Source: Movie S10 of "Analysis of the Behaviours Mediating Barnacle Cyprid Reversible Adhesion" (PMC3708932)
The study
The authors use high-speed light microscopy to film live cypris larvae (cyprids) of the acorn barnacle Semibalanus balanoides, collected from wild plankton, as they explore clean, unmodified polystyrene in seawater. Cyprids walk on paired antennules; the third segment of each bears an antennular disc covered with fine cuticular villi. Earlier work showed that a proteinaceous material is secreted at the disc, but its role and mechanical nature were debated.

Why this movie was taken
It is a close view of an antennular disc at the surface during exploration. Transmitted light, greyscale, single panel; no stain or fluorescent marker. Inverted microscope, 60x objective, camera recording at 500 frames per second. The view appears to be a side profile (the paper says such views came from chamber walls), but this is not stated for this movie. The caption gives about 1 s for the sequence; 122 frames at 500 per second would be about 0.24 s, so real timing is uncertain. No clock or scale bar. Small dark specks recur at the same positions in the first and last frames.

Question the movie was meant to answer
What can be seen at the interface between the antennular disc and the surface during exploration?

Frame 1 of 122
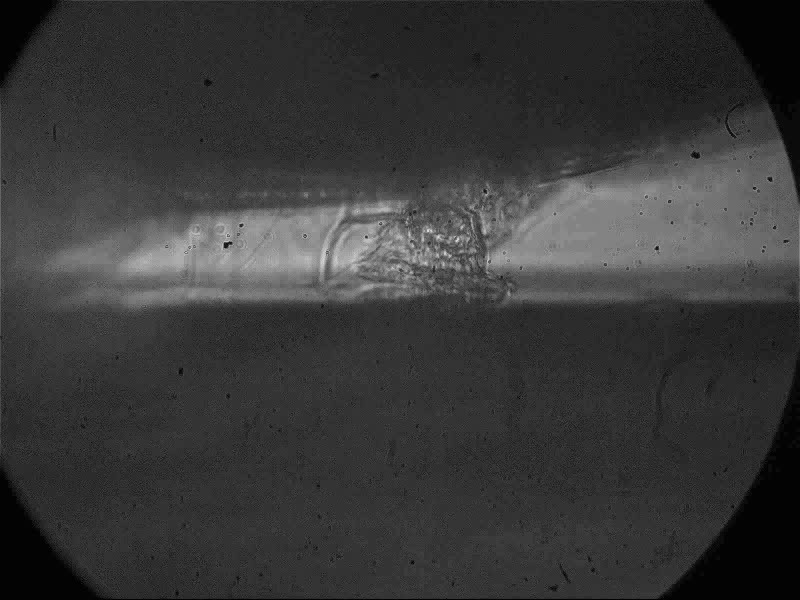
The cyprid is the barnacle's settlement-stage larva, and here it tests a surface by holding on through an antennule, a paired limb used for walking. The third segment ends in the antennular disc, whose fine cuticular villi should let a stiff cuticle conform closely to the substrate. Earlier work showed that gland cells deliver a proteinaceous secretion to this disc. Exploration demands a grip that resists water movement yet releases at every step, unlike the permanent cement laid down at settlement. The movie probes what lies in that interface: whether contact is dry, or whether secretion bridges villi and plastic and then stretches, breaks or stays behind as the disc moves.

In this frame the antennule's end is probably in contact. The densely folded, granular structure spans the bright gap and spreads along the gap's lower edge, which I take to be the polystyrene, as a flattened foot with a small projecting lip. A smooth, curved outline beside it may be cuticle or another part of the antennule; I cannot assign it confidently. Individual villi are not resolved, and no strand of secretion is distinguishable. A still image cannot show whether the disc is bearing load, settling or about to detach; its movement relative to the substrate will tell.

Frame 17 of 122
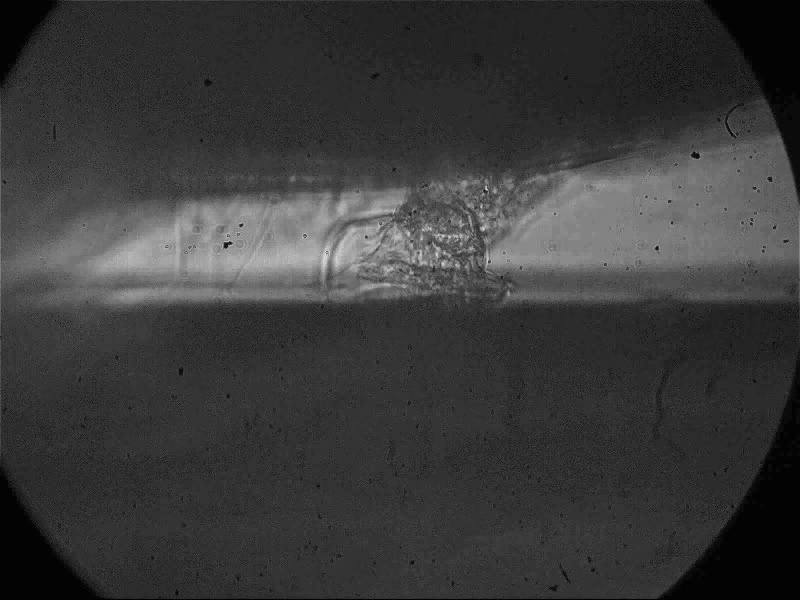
The antennular disc holds its position while the part of the cyprid above it moves steadily away from the plastic. The dark mass, probably the body or a proximal part of the limb, rises and widens the gap, exposing more granular tissue at its junction with the antennule. The flattened foot and its lip stay put, with no visible slip or peeling at the edge, which strengthens the reading that the disc is attached.

The disc is therefore acting as an anchor, though its load is uncertain. If muscles are lifting the body against the grip, the interface is under tension; if the antennule is extending and pushing the body up, it could be under compression. The smooth curved outline beside the disc barely moves, so it probably belongs with the anchored end.

Faint lines crossing the gap farther along become clearer, and one now spans most of it. They could be setae or strands of secretion; nothing here tells which. No secretion is identifiable under the disc.

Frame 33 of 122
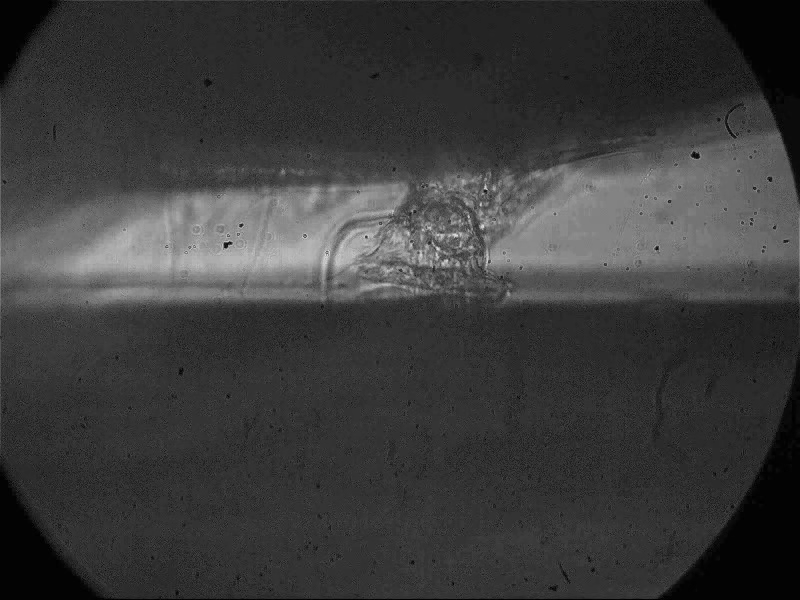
The cyprid's body keeps shifting over a fixed antennular disc, now sliding slightly along the surface as well as lifting away from it. The dark mass above drifts away from the disc on the side of the smooth curved outline, and its rise looks slower than before. The foot and its lip hold essentially the same place on the plastic, while the granular tissue above rearranges its folds. The antennule is therefore probably absorbing the movement by bending or stretching above the grip, although the sign of the load is still unresolved.

The faint lines across the gap now look more like setae than secretion. The farther line travels along its whole length with the body, and the oblique one becomes more upright as its lower end moves toward the disc. Strands stuck to the plastic should keep their lower ends fixed, unless they were sliding. No secretion or edge peeling is visible under the disc.

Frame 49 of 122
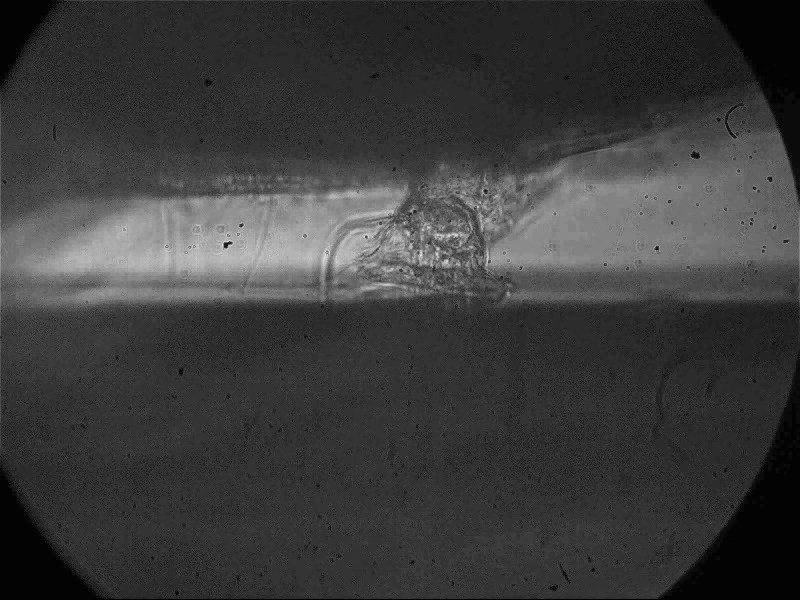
The cyprid now pivots over its anchored antennular disc rather than simply lifting away. On the side of the smooth curved outline, the body's rise stops and its underside begins to settle back toward the plastic, while beyond the lip the body keeps rising at about the same pace as before. The lift has therefore not paused; it has become one-sided, which turns the larva about the foot. The foot and lip hold the same place, and the granular tissue above keeps its domed outline. Flexible joints or soft cuticle above the disc are probably taking up the rotation, letting the larva shift its posture without breaking contact. If the disc is bonded, the force on it is probably being redistributed, but its sign is still unknown.

Beaded texture along the settling underside becomes clearer, probably cuticle or fine setae tilting into focus. The faint lines stay nearly in place, with the oblique line's lower end almost fixed, so this interval adds no support for calling them setae over strands. No peeling or stretched secretion appears under the disc.

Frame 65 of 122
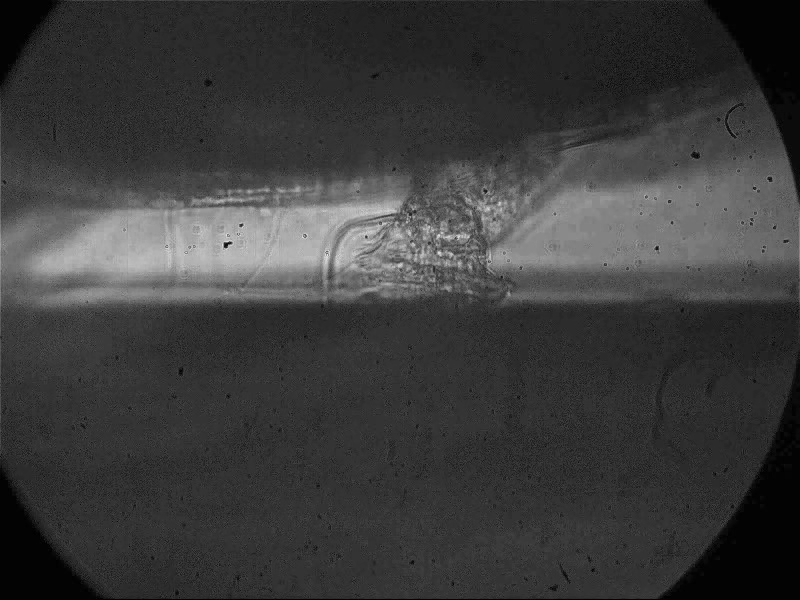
The cyprid continues its pivot over the anchored antennular disc. The body's underside settles further toward the plastic on the side of the smooth curved outline and rises on the other, gradually and without a jerk, as expected of a smooth posture change rather than a sudden release. The foot and lip stay put, so contact outlasts a larger rotation.

The deformation lies above the disc: the dome-like outline in the granular tissue breaks up into a more even mass with finer, flatter folds. Soft cuticle is probably crumpling and unfolding as the limb bends, though tilt through the focal plane could contribute. Such compliance could limit the peeling force reaching the disc edge.

The oblique line now bows, its upper end moving with the body while its lower end stays near the plastic. A flexible seta touching the surface would do this, but so would a slackening strand, which weakens the earlier case for setae.

At the foot's near margin, a faint swelling on the plastic sharpens into a small dark dome. It could be secretion gathered at the disc's edge, but a fold of the disc's own rim coming into focus would look the same. No stretched secretion is distinguishable under the disc.

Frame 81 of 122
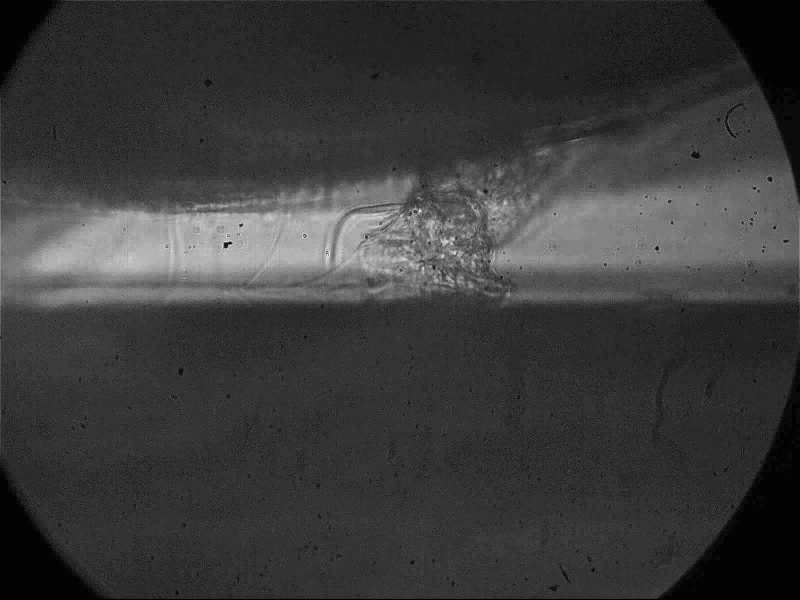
The antennular disc's grip now seems to be giving way on one side. The near edge of the foot, facing the smooth curved outline, draws inward and rounds up, while the lip opposite stays on the plastic. The change is gradual and accompanies the continuing pivot, with the body rising beyond the lip. This may be the start of peeling from one edge, which generally needs less force than pulling a whole pad free, but a fold of soft cuticle above a still-bonded disc could look similar. The small dark swelling at the margin keeps its place as the edge draws away from it.

The curved outline stays still for most of the interval, then its lower end lifts clear of the plastic and it reads as a bent rod. Having been motionless while the foot held, and lifting as the foot's edge lifts, it belongs with the disc-bearing third segment. In another detachment filmed in the same study, a matching rod projects from the limb just above the disc and rises with it. It is probably the large postaxial seta that other barnacle cyprids carry on this segment (PMC9254672, PMC10267106).

A fine line from the granular tissue becomes straighter and longer, slanting toward the plastic outside the retreating edge. It could be secretion drawn taut, or a seta or cuticle edge newly exposed. Whether it thins, snaps or recoils should help decide.

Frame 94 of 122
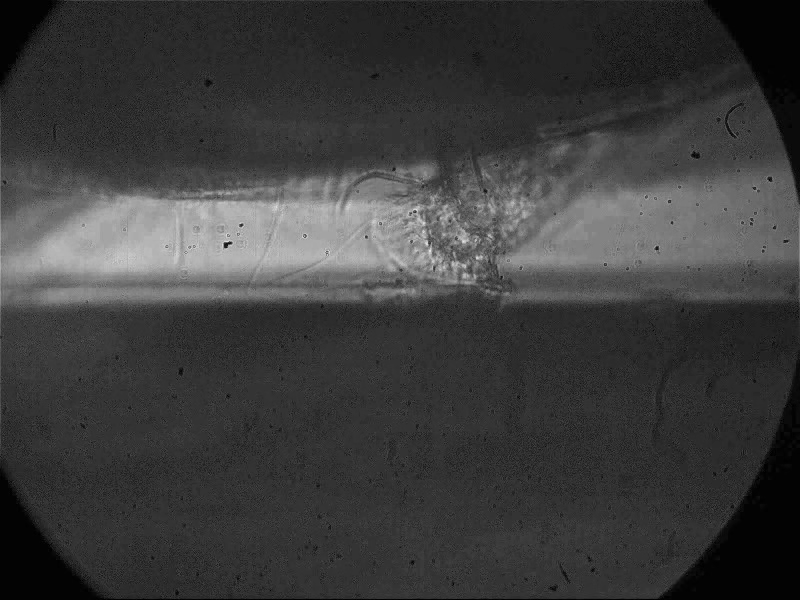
The cyprid is now peeling its antennular disc off the plastic, which supports the earlier suspicion of release from one edge. The near edge keeps drawing up while the lip opposite holds, so the disc's contact face tilts open like a hinge and the remaining attachment narrows toward the lip. The body above the retreating edge has stopped settling and rises, probably supplying the pull. Concentrating load along a moving front should let the larva break its grip with less force than a straight pull.

A ragged fringe appears along the exposed face, perhaps villi, with a thin curved film outside it that could be the disc's cuticular flap or stretched secretion. Dark material stays on the plastic where the foot has lifted: a candidate for left-behind secretion, although an out-of-focus part of the disc could look similar.

The bent rod rises freely with the antennule, strengthening its reading as a seta. The fine slanting line lengthens and the oblique one straightens, but neither visibly snaps or recoils, so seta versus strand remains open for both.

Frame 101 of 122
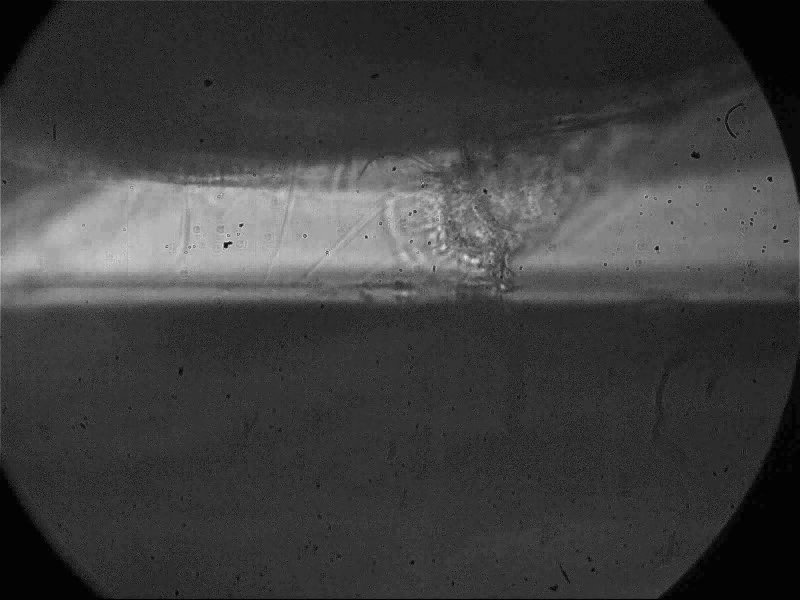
The cyprid's antennular disc is now almost free, its release front having advanced steadily to the lip. The contact face tilts further open and lifts over most of its length, leaving a narrow dark neck that still reaches the plastic at the lip. The body keeps rising and shifts toward the lip, so this last contact is probably under tension. The neck could be the disc's trailing rim, a few villi or secretion being stretched; they cannot be separated here.

The exposed face shows a clearer row of short, regular ribs beneath the thin curved film. The film travels with the disc and keeps its shape, which fits a cuticular flap better than secretion stretched to the plastic.

The lines' lower ends move with the larva, including the slanting one, whose tip sweeps toward the disc without snapping. That favours setae over anchored strands. The dark material on the plastic stays put as the disc withdraws, so it is probably not part of the disc, and left-behind secretion remains possible.

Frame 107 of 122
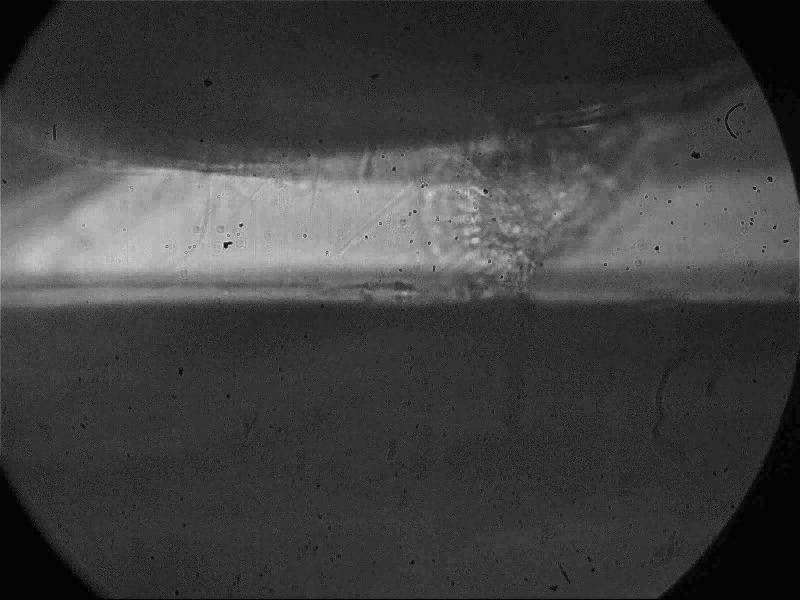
The cyprid's last contact is beginning to give way, and it seems to go by dragging rather than by a clean snap. The neck at the lip first holds its place while the body keeps rising and moving past it, then its lower end shifts along the plastic in the same direction. That is probably the disc's trailing rim slipping or being pulled off as the load becomes more shearing, although focus drift could blur the exact contact point.

The disc's contact face is now nearly upright, its ribs forming a steep row. The neck does not draw out into a single thinning thread. Faint short streaks run from the lower face toward the plastic and could be villi or fine secretion threads; they are too indistinct to decide.

The slanting line's tip now lifts well clear of the surface and travels with the antennule, making a seta much more likely. The dark material stays on the plastic, and similar faint patches lie beneath the withdrawing face, consistent with residue but not proof of it.

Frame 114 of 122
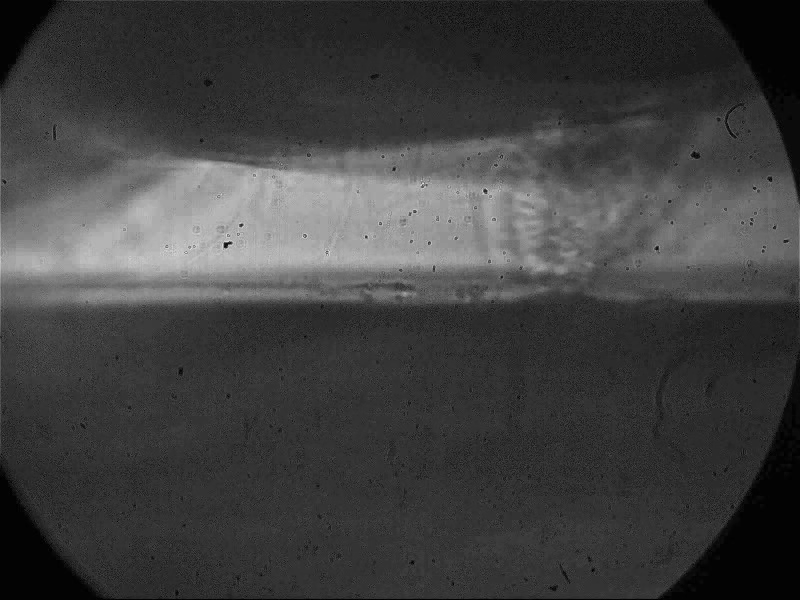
The cyprid's disc comes almost wholly off the plastic, and it does so by checking and then surging. While the granular neck still reaches the surface, the body stops rising and its travel along the plastic slows to less than half its previous pace. Just past the middle of the interval it speeds up about fivefold within a few frames, as the neck's lower end lifts and narrows. A last contact that catches, loads and then lets go would produce this, so some grip probably persists at the rim until nearly the end. Body, limb and disc slow and surge together, though, so a pause in the larva's own stride is not excluded. In another movie from the study, the authors took jerking at removal as a sign of adhesion. No recoil of the disc relative to the limb is visible.

A smooth, low dark mound appears under the neck and travels along the plastic with it. This could be soft secretion drawn up and dragged as a meniscus, or the trailing rim still touching. A shadow or reflection of the disc at the plastic edge would also move with it, so the mound is not proof of adhesive.

A second dark patch, previously under the withdrawing face, stays on the plastic and is now clear of the disc. With the earlier patch, it strengthens the case that the disc leaves material behind, although material already on the surface is not excluded. The flap-like film straightens but still travels with the disc, while the slanting line fades, probably by leaving focus.

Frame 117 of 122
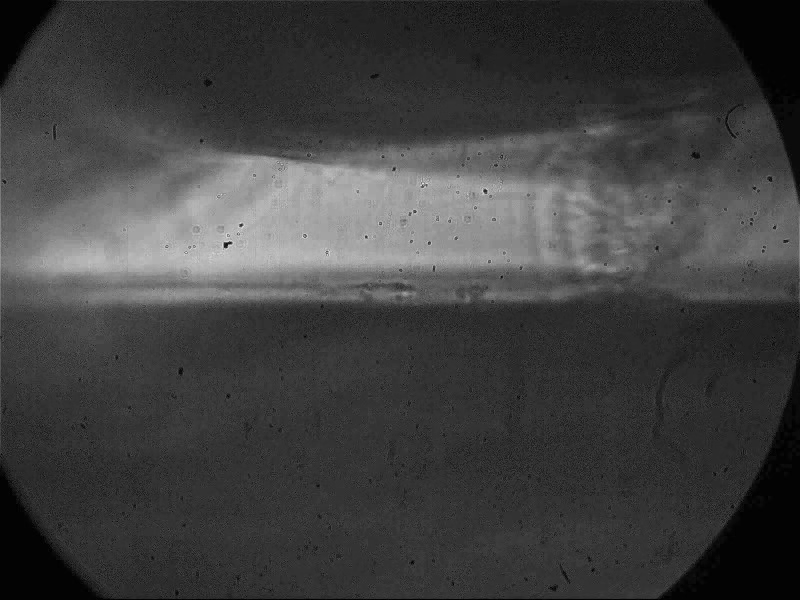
The cyprid is now carrying its antennular disc along the plastic rather than lifting it farther. The body, limb and disc shift together in the same direction at a steady pace, while the disc's lower end keeps about the same height. With no lag or recoil at that end, little or no attachment seems to be holding it, so this is probably the swing of a freed limb or the whole larva moving, although light rim contact is not excluded.

The mound beneath the disc keeps pace without trailing, thinning or snapping. Secretion dragged over the plastic should tend to lag or stretch, so my meniscus idea is weaker and an optical effect of the disc near the edge is more likely.

Both dark patches stay fixed where the foot had been, and no distinct new patch appears along the disc's path. If they are secretion, they were probably left during attachment and peeling rather than smeared during this transit. The film moves unchanged with the ribs, again fitting a cuticular flap.

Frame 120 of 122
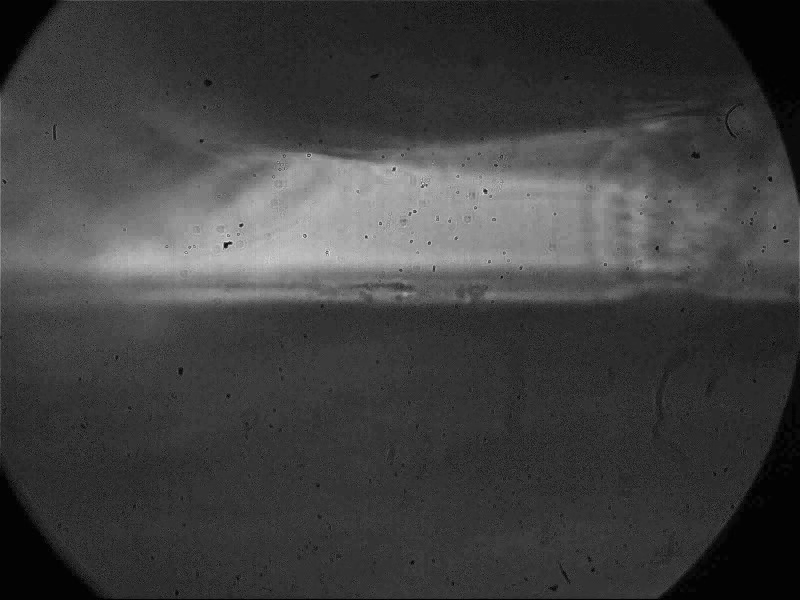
The cyprid keeps carrying its freed antennular disc along the plastic, with body, limb and disc advancing together at a steady pace. The disc's lower end neither lags nor jerks, so any adhesive link still attached must be too weak or too compliant to hold it back visibly. Because the body moves about as far as the disc, whole-larva movement now explains this transit better than an independent swing of the antennule.

The contact face stays nearly upright while its ribs line up more clearly parallel to the film. That probably reflects a slight turn or focus change rather than villi recoiling. The mound still travels under the disc without drawing out, again favouring an optical effect over dragged secretion.

Both dark patches remain where the disc had been attached, and no thread visibly connects them to it. Both keep their outlines, so neither is relaxing, spreading or being drawn after the disc. They fit adhesive residue left at detachment, but their composition cannot be identified here.

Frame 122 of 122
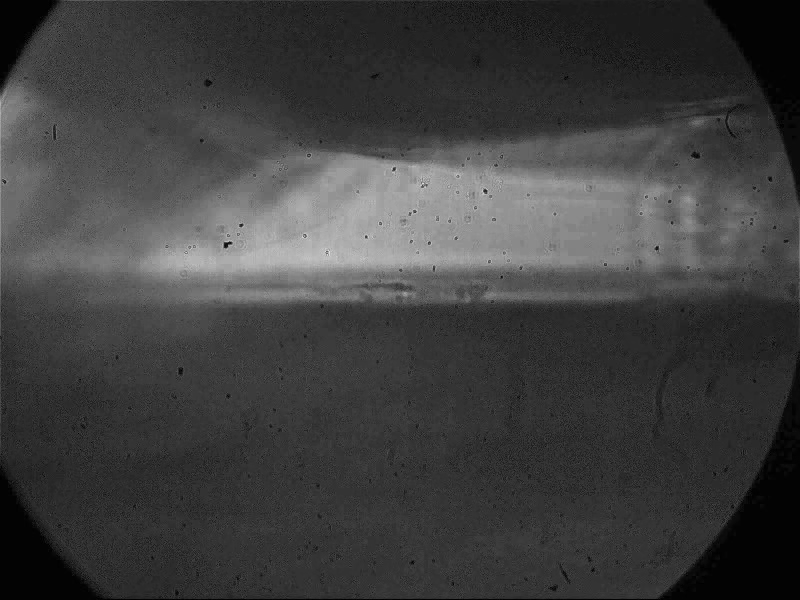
The cyprid carries its freed antennular disc still farther from the old contact site, with the body and disc advancing together by similar amounts. A blurred part of the larva on the trailing side follows, its rear edge letting more light through, which fits whole-larva movement. The disc shows no lag or recoil, so nothing visibly tethers it. Its ribs and flap-like film blur, probably through turning or leaving focus, and the mound beneath becomes less distinct with them, as expected of an optical effect.

Both dark patches remain in place with their outlines essentially unchanged, so they neither follow the disc nor spread visibly. In other work, exploring cyprids leave proteinaceous footprints, and these patches could be such deposits. If so, release probably involved failure within the secretion or between it and the disc, leaving some bonded to the plastic. The foot covered the site at the start, however, so pre-existing material is not excluded, and unstained light cannot identify protein. The best-supported result is release by edge-first peeling, without an identifiable stretched adhesive thread.

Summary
The cyprid grips with an antennular disc whose villi and secretion are thought to work together, and must release that grip at every step. Because timing is uncertain, times are given first for 500 frames per second, then for a 1 s sequence. Through frame 65 (0.13 or 0.5 s), the disc stays in place while the body lifts, shifts and, after about frame 33, pivots above it. Soft tissue above the disc refolds, probably limiting the load reaching its edge. By frame 81 (0.16 or 0.66 s), one edge draws up, and by frame 94 (0.19 or 0.76 s) the disc is peeling open toward the opposite lip. The contact narrows to a neck at frame 101 and drags along the plastic by frame 107. The larva then slows to less than half its pace near frames 109–110 (0.22 or 0.9 s) and surges forward as the neck leaves the surface, almost wholly released by frame 114 (0.23 or 0.93 s). It carries the disc away by frame 122 (0.24 or 1 s), leaving two dark patches at the old contact site.

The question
The movie answers partly. At the interface, a seemingly close contact (frames 1–65) opens from one edge (81–101), exposing a ribbed face, perhaps villi, with a flap-like film that is probably the velum, a cuticular structure encircling the disc in other barnacle cyprids (PMC9254672). A small dark swelling sharpens at the foot's margin (49–65), more dark material is uncovered there as the disc withdraws (81–101), and two patches remain fixed after it leaves (114–122). They fit deposited secretion; exploring cyprids are known to leave footprints that stain as protein (PMC5361150). They could have been there beforehand, since the foot hid most of the site, and nothing here identifies protein. No strand can be identified as secretion stretching or snapping. The check and surge at the end suggest that the last rim contact still held, but a pause in the stride could look the same. The movie therefore shows the mode of release fairly clearly, but not the adhesive's mechanical nature.

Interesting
1. The disc opens like a hinge while the body pivots (frames 81–101), then the last contact drags, checks and lets go (101–112). Peeling could make most of the release cheap and leave a final grip at the rim. I am confident of the peeling and of the change in pace, less so that adhesion rather than muscle causes the pause. Imaging contact area from below by interference reflection, alongside force measurement, would test this.

2. The two patches are separated within the former contact site (114–122). Secretion might be delivered or fail unevenly, leaving material only in places. Confidence is low. Imaging the surface beforehand, then applying antibody staining or atomic force microscopy to the same site, would separate residue from prior debris.

3. A curved rod appears to reach the plastic from about frame 25, stays still while the disc holds, and lifts as peeling begins (79–94). It is probably the postaxial seta of the third segment, and could sense contact or disc tilt and help time release. Its identity is probable, its sensory role a guess. Electron microscopy could confirm it; ablating it, or recording its nerve during deflection, would test function.

